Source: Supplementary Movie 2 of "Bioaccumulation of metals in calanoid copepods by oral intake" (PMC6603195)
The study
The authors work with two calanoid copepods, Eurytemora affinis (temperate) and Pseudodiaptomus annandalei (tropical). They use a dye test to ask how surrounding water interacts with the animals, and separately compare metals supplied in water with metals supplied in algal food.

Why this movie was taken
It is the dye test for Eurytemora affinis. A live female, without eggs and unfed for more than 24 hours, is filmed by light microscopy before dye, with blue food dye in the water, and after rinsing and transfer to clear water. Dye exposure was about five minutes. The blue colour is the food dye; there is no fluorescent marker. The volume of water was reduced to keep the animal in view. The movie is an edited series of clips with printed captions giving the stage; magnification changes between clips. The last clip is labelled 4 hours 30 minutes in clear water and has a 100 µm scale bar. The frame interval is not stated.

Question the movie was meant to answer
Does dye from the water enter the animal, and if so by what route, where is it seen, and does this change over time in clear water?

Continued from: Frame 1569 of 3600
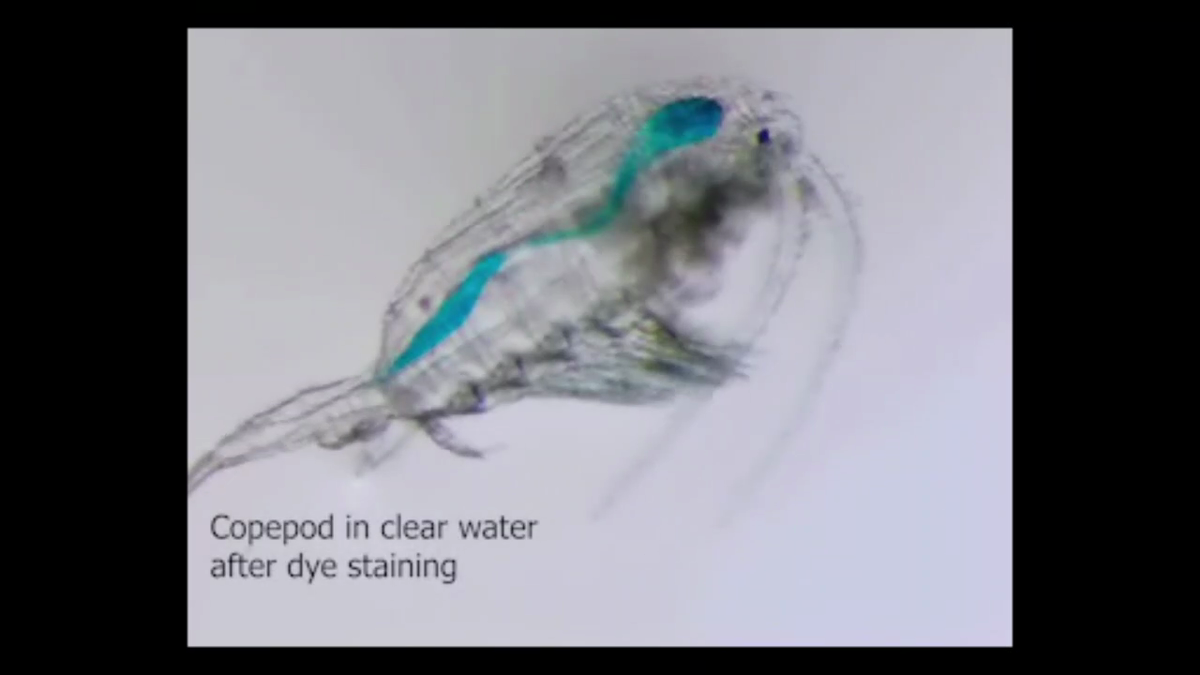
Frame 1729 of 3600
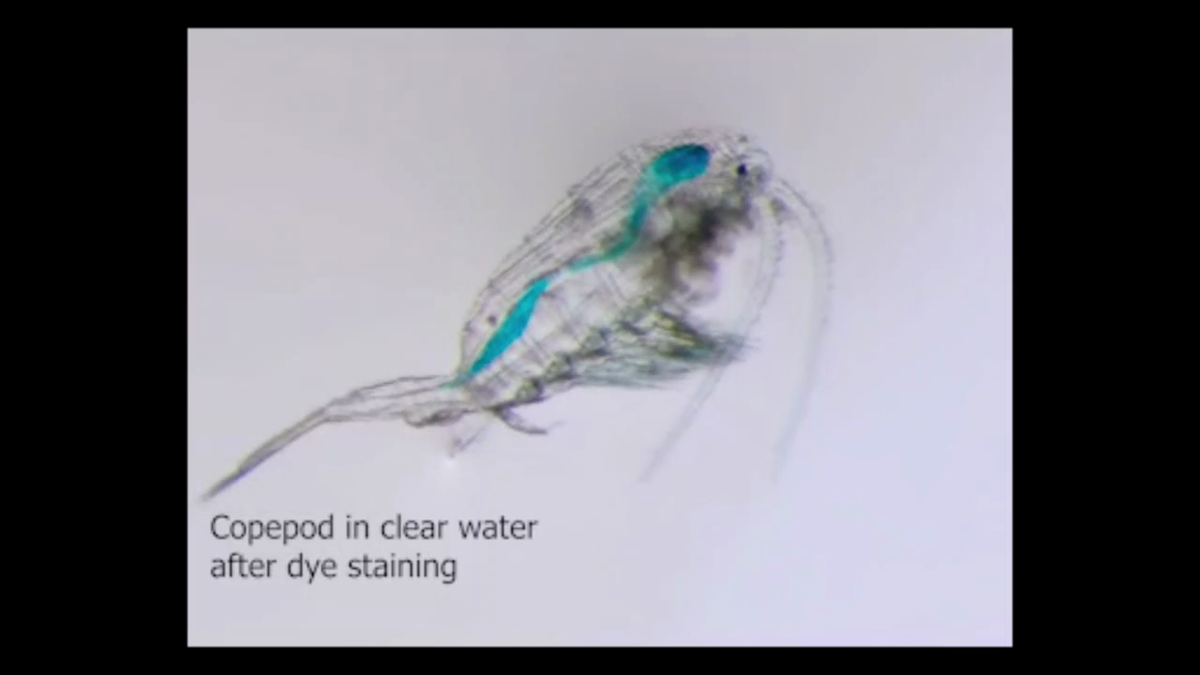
The midgut has paused its tailward transport and is holding the dye in two portions, the full front pouch and the spindle-shaped slug, still joined by a thin thread. The whole animal appears smaller because of magnification. Relative to her eye, dark speck and prosome-urosome junction, neither the slug's ends nor the constriction has clearly shifted. Its rear tip remains tapered to a fine point at the junction, as though meeting resistance there. This need not be the start of the hindgut, since in another copepod, *Oithona*, the midgut continues into the urosome, and its wall shows local contractions (PMC5957050); a contracted stretch of posterior midgut would fit as well. Gut contraction is therefore probably intermittent, with storage between pushes.

The wider view now takes in the urosome to its end, near the anus, and no dye column or expelled plume is evident there. This fits retention ahead of the urosome and gives no support for continuing anal entry, though it cannot rule out earlier uptake by that route. The surrounding tissue stays undyed, and her legs remain folded, so body movement is not driving transport now.

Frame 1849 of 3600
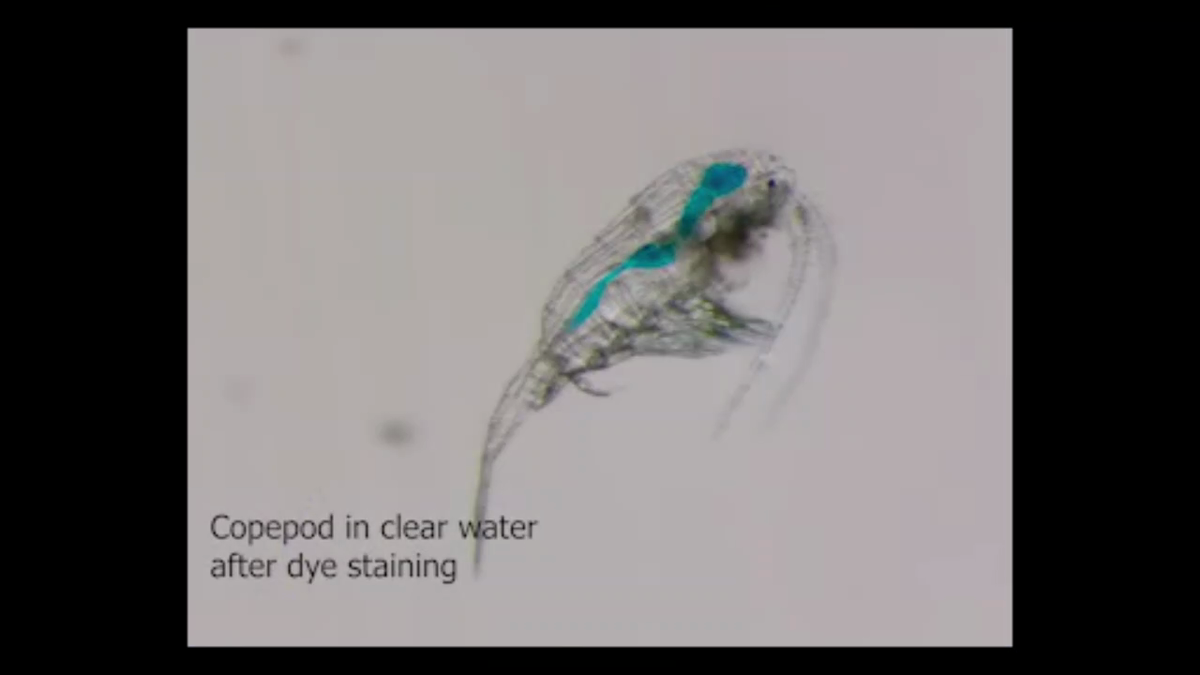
The midgut has redistributed its dye again, so the pause was brief and storage is not fixed. In a closer clip the front column has a broad limb reaching mid-prosome, while the posterior slug is thinner and paler. In a last, wider clip a waist separates the front pouch from a new mid-prosome bulge, and the slug's rear tip ends short of the prosome-urosome junction it had reached. These changes appear across cuts rather than within a clip, so their direction and timing were not seen.

Visceral muscle could have driven dye forward from the slug as well as fed dye back from the pouch. Such back-and-forth mixing would bring fluid repeatedly against the absorptive lining. But some rear dye may instead have moved on: in the closer clip a short, faint streak of dye lies just past the junction, in the base of the urosome, so the passage there is not completely closed. No dye column reaches farther down the urosome and no plume is evident.

Her urosome swings ventrally without obviously reshaping the dye, which favours gut muscle over body bending as the driver. The tissue around the gut still shows no dye.

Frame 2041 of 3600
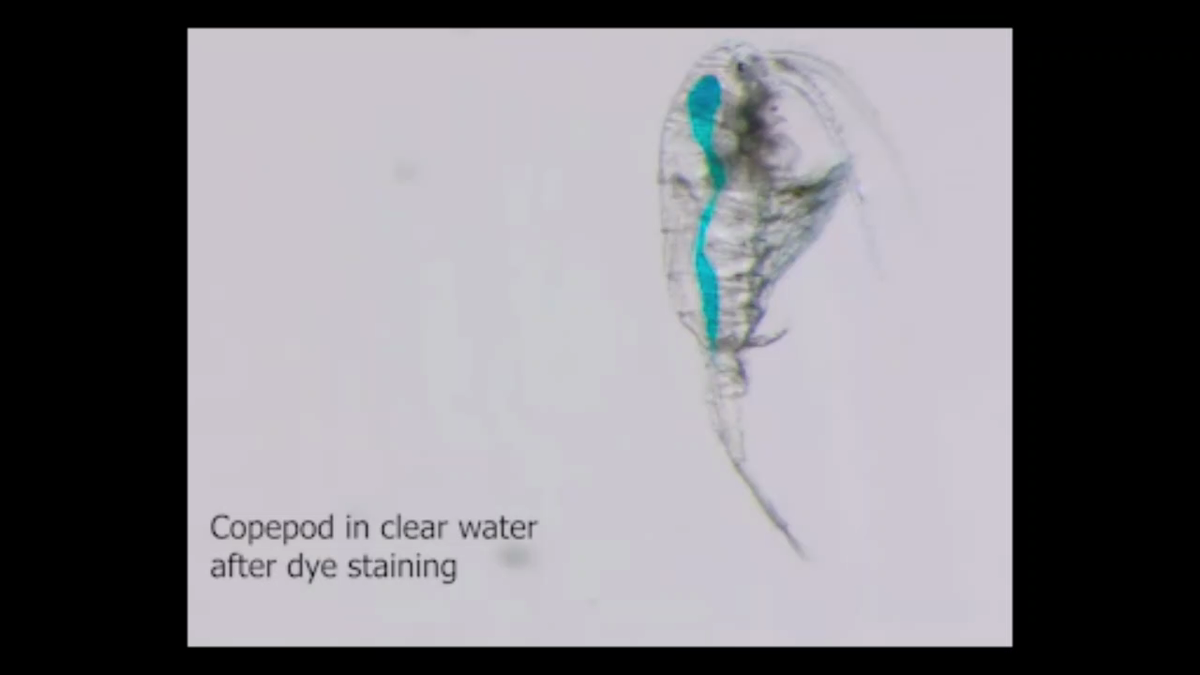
The midgut sends a second portion of dye tailward, showing that the push seen earlier repeats. While the female barely changes posture, the mid-prosome bulge narrows as the rear slug thickens and its tip advances back to the prosome-urosome junction. After she turns, the bulge keeps shrinking to a thread while the slug stays full. One part filling as the next empties suggests fluid moving along a continuous lumen, probably squeezed by a rearward wave of circular-muscle contraction. The swimming legs stay folded, so they are not driving it.

By the end, after another turn, the front column is swollen again behind the mouthparts, with a thin strand beyond it. This is probably the next portion leaving the pouch, although her new angle also alters its shape.

The tip again stops around the junction, with at most a faint trace beyond, supporting a narrow or closed passage there. No expelled plume is evident, and the tissue around the gut remains clear, so the dye still appears confined to the lumen or its lining.

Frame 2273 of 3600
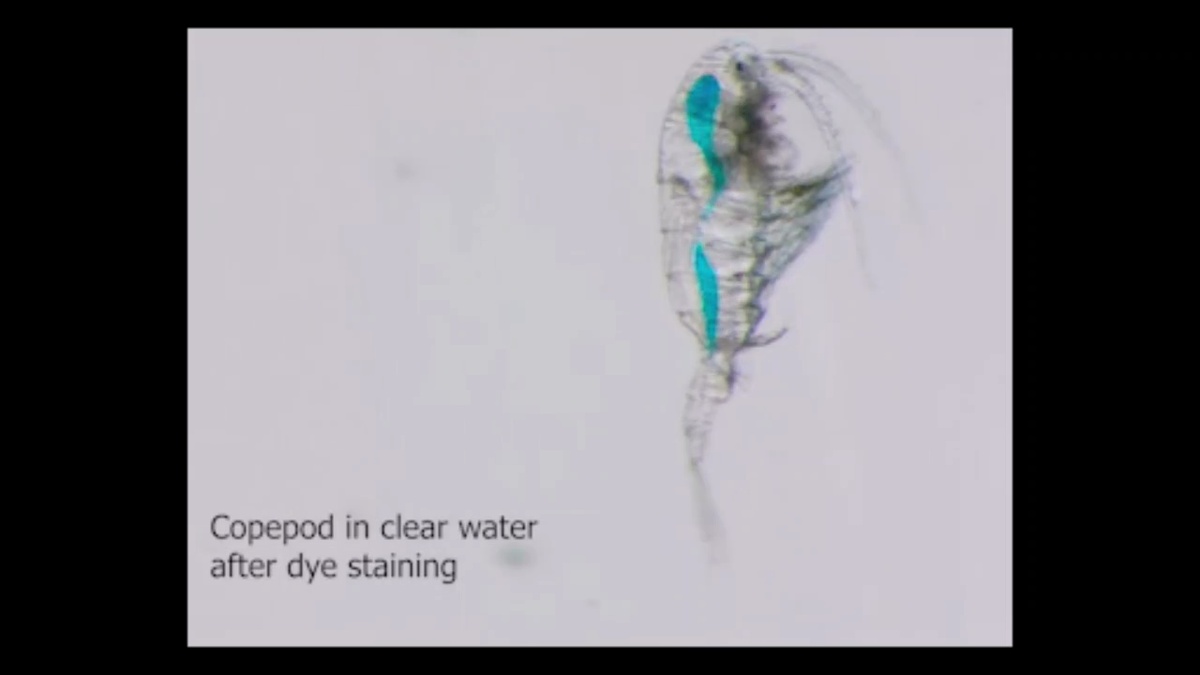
The midgut has pinched its dye into two nearly separate portions, showing that its wall can close the lumen almost completely. While the female's prosome barely moves, the mid-prosome thread thins and then breaks into a gap crossed by at most a faint trace. The rear slug gains a tapered front end but stays in place. This is probably a tight ring of circular-muscle contraction, which would limit backflow and hold that portion against the absorptive lining. The front column's tail reaches a little into the narrowed zone without refilling the slug, so the next portion I suggested was leaving the pouch has not been delivered.

Her urosome flexes ventrally, returns, then swings dorsally by the end, yet the slug's rear tip stays at the prosome-urosome junction. Bending the urosome therefore does not open that passage or visibly expel dye. The surrounding tissue remains clear, so this is still storage within the gut, with no sign of emptying or leakage.

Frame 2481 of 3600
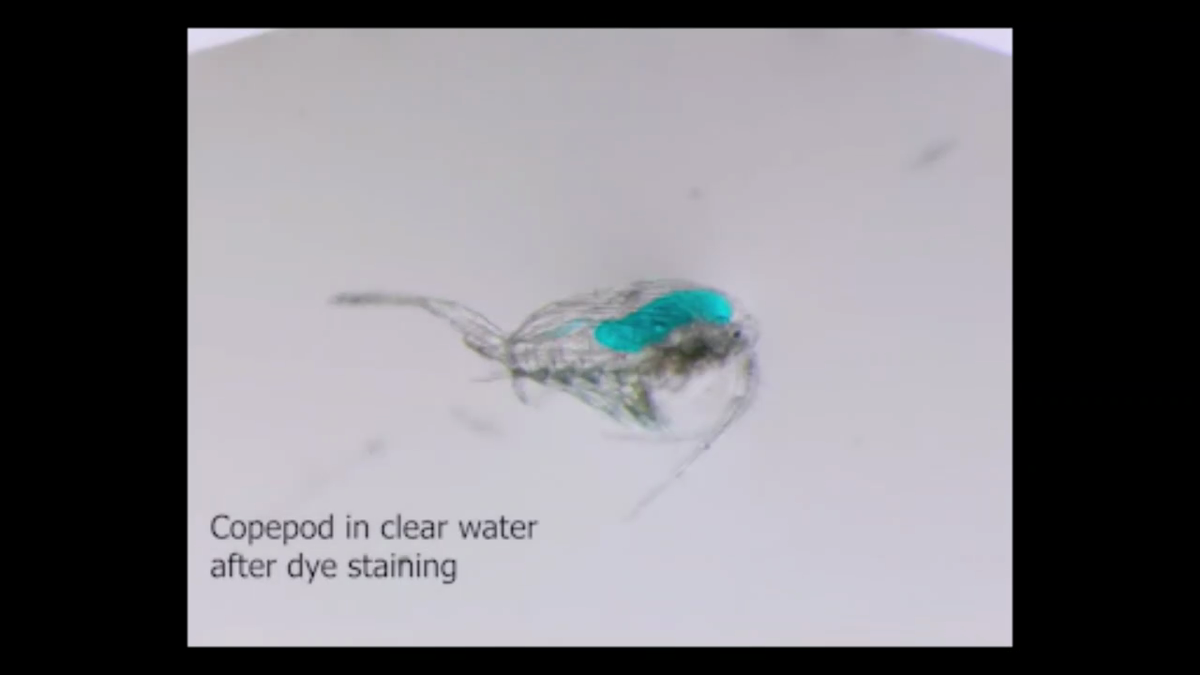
The midgut no longer holds its dye as two similar portions: by the end one broad, blunt-ended column fills the anterior and middle prosome. The change comes in steps at several cuts and hardly at all within a clip. First the rear slug is already a pale streak behind a longer front column; then the streak is not seen and the column is blunt; finally a faint streak lies behind it again. The tight closure was therefore temporary, but headward flow was not watched. Reverse peristalsis is possible, and so is loss of rear dye through the hindgut, although the urosome shows no dye column and no plume.

Moving the same fluid about cannot explain the new column. It is about half as wide again as the earlier one, rising from roughly 0.11 to 0.16 of prosome length, and the dyed area is about 1.6 times larger for her size, yet the dye absorbs less light through its core even when compared with nearby tissue. A wider but paler column means that fluid has been added. She has probably swallowed clear water that swelled and diluted the contents; fluid secreted into the gut is the alternative. If this is drinking, it continues without food.

The tissue around the gut still shows no obvious dye.

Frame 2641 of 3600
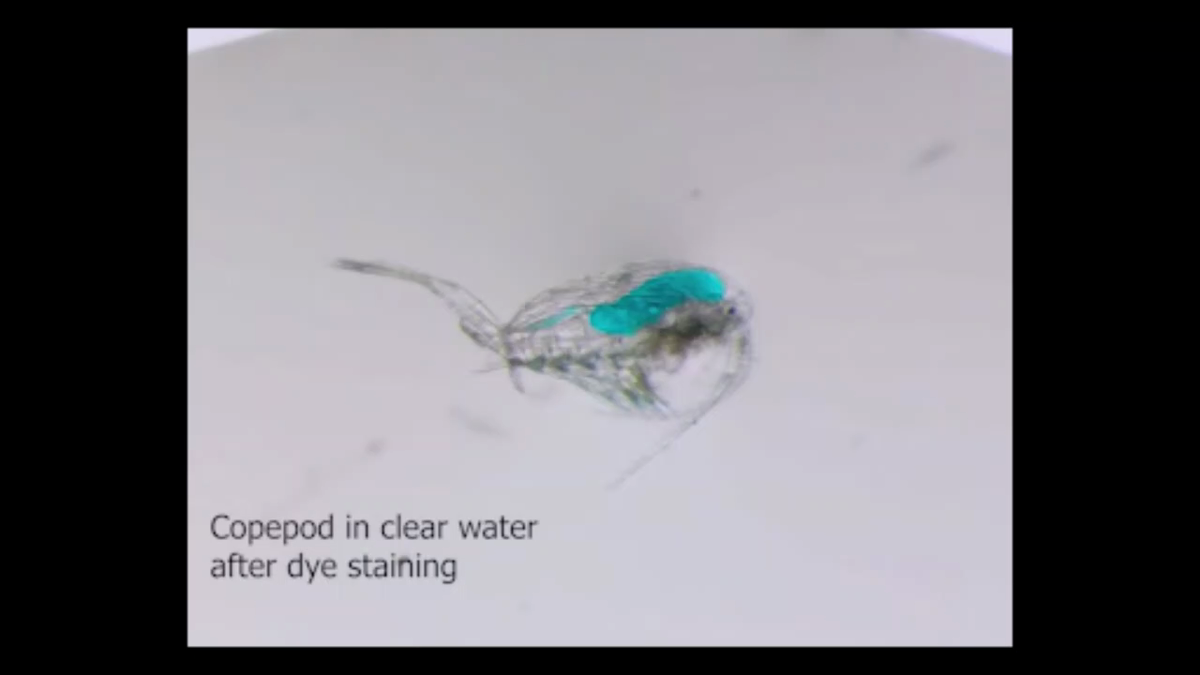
The midgut is holding its dye in a resting phase. The front column keeps its full width and blunt rear end, with no new waist and no advance tailward. The thin streak behind it looks slightly longer and sharper toward the prosome-urosome junction but does not fill. This favours residue in a nearly collapsed lumen over the start of another push, although a very small trickle from the column, or a slight change of focus, could also lengthen it. The midgut wall therefore probably alternates between bouts of contraction and storage, as in the earlier pause.

The urosome swings dorsally, partly returns and lifts again while the swimming legs stay mostly folded. These trunk-muscle movements neither reshape the column nor visibly expel dye, and no dye column appears in the urosome. The column also does not visibly swell or pale further, so there is no new sign that she is swallowing clear water, and the surrounding tissue remains free of obvious dye.

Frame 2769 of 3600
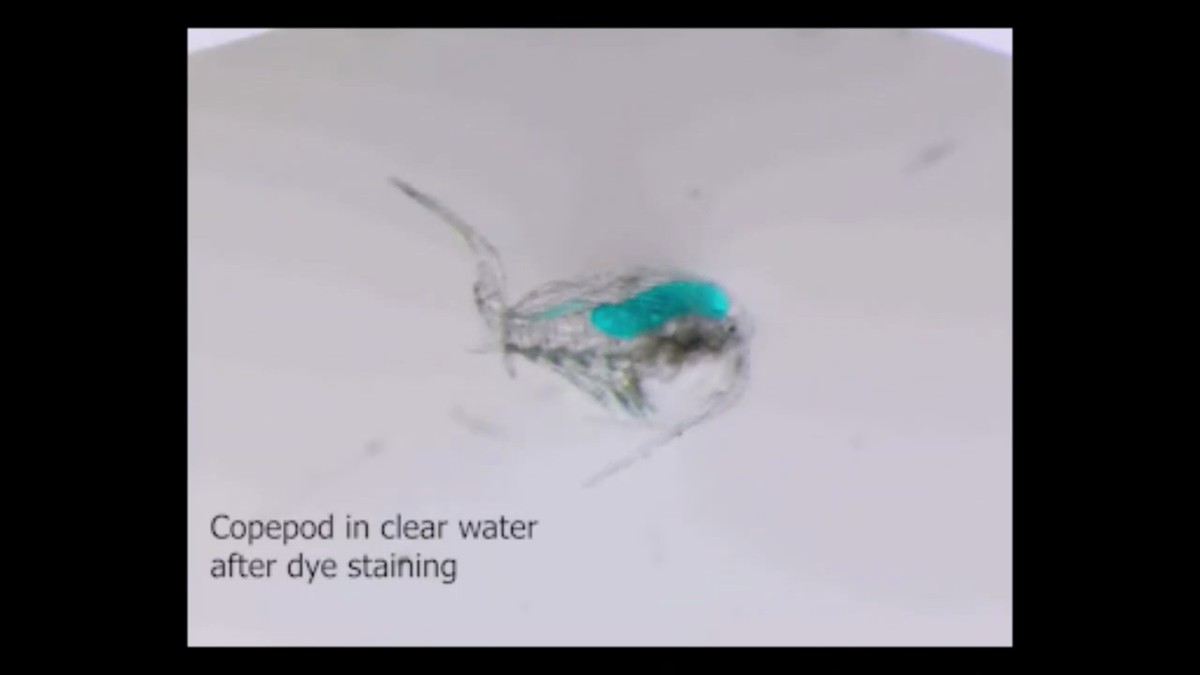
The midgut stays at rest, still storing its dye while the trunk muscles work around it. The front column keeps its width, blunt rear end and even depth of dye, with no new waist, so no peristaltic wave has started. Its small tilt near the beginning matches the whole prosome rolling or tipping slightly.

Meanwhile the urosome lifts, drops back nearly level, then swings further dorsally than before. Dorsal longitudinal muscles running from the prosome probably pull it up and their ventral opponents lower it. Even the strongest bend neither displaces the column nor brings visible dye into the urosome, so gut transport remains separate from body bending.

The thin rear streak lengthens and shortens slightly as she shifts, without filling. That makes a steady trickle from the column less likely, and favours residue in a collapsed lumen seen at changing angle and focus. The surrounding tissue shows no obvious dye, so retention within the gut continues.

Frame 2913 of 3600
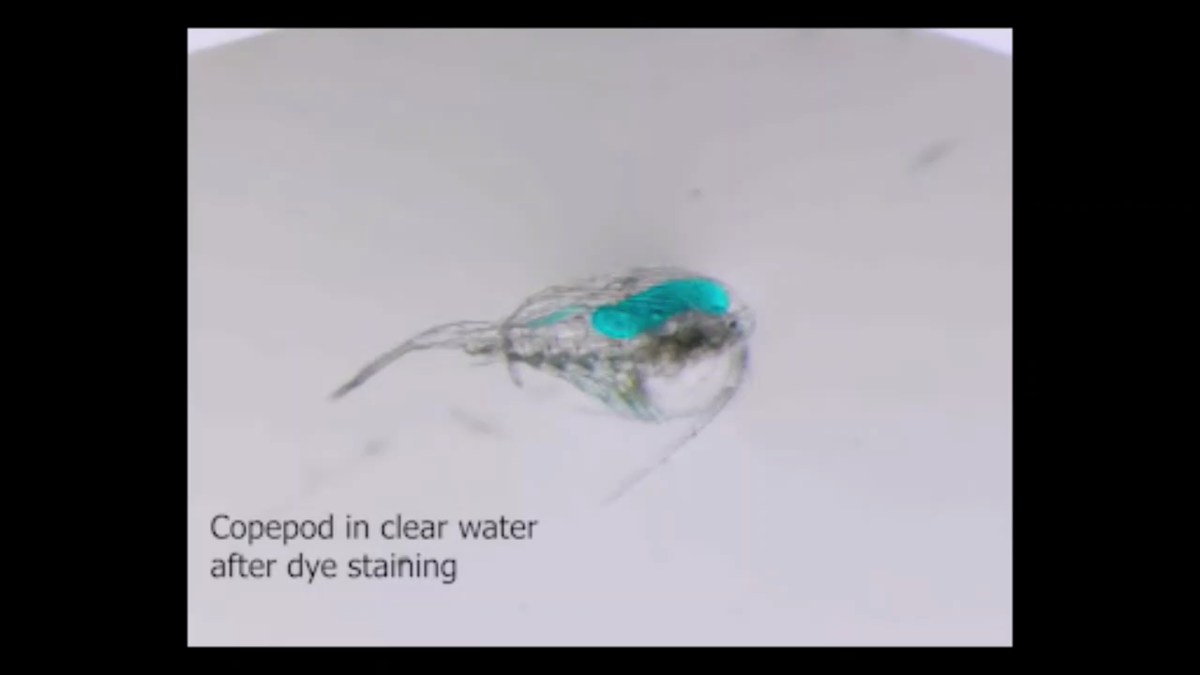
The midgut remains at rest with its dye stored, while the urosome makes one large swing. She holds the urosome up dorsally as her prosome tips and settles back, then lowers it quickly through the body line to a slight ventral droop, where it stays. Probably the dorsal longitudinal muscles relax as their ventral opponents shorten.

This posture is a useful test of what holds the dye back. With the prosome-urosome junction no longer sharply bent, the front column still keeps its width and blunt rear end, the thin streak still does not fill, and no dye column appears in the urosome. Retention is therefore unlikely to come simply from a gut kinked by dorsal bending; a contracted or collapsed gut behind the column, with no propulsive wave under way, fits better.

The tissue around the gut stays clear, and the faint tint along the folded swimming legs is still probably surface dye.

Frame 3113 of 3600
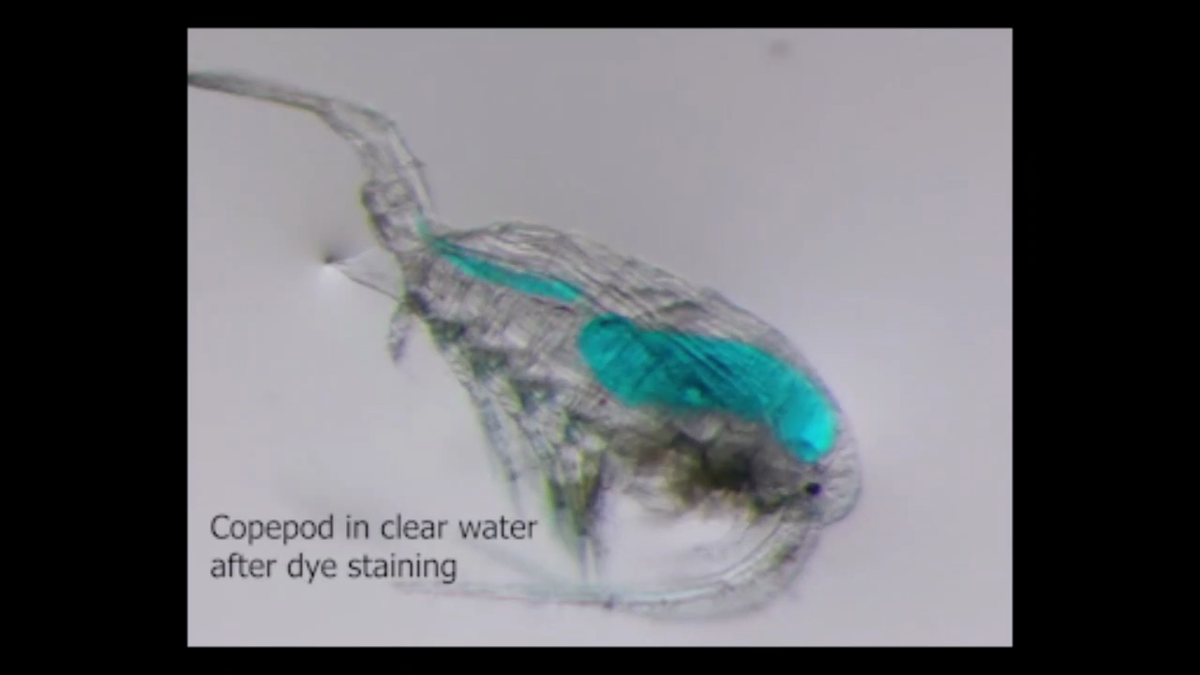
The midgut is still storing its dye in two portions, and this closer view shows that the rear one is more than a faint residue. It is a narrow, well-filled spindle running from just behind the front column to the prosome-urosome junction, with a small trace reaching the urosome base. I earlier favoured residue in a collapsed lumen; a partly filled, narrowed lumen now fits better, although a probable cut could also hide some refilling.

The front column keeps its outline, and a small pale spot within it stays put, so its contents are not visibly being churned or driven along. The fine fibres crossing the column, probably longitudinal trunk muscles, look undyed, as does the surrounding tissue.

Meanwhile the urosome lowers from a steep dorsal bend and partly lifts again without pushing more dye past the junction. The mouthparts blur briefly, probably moving, but no swallowed water visibly swells or dilutes the column.

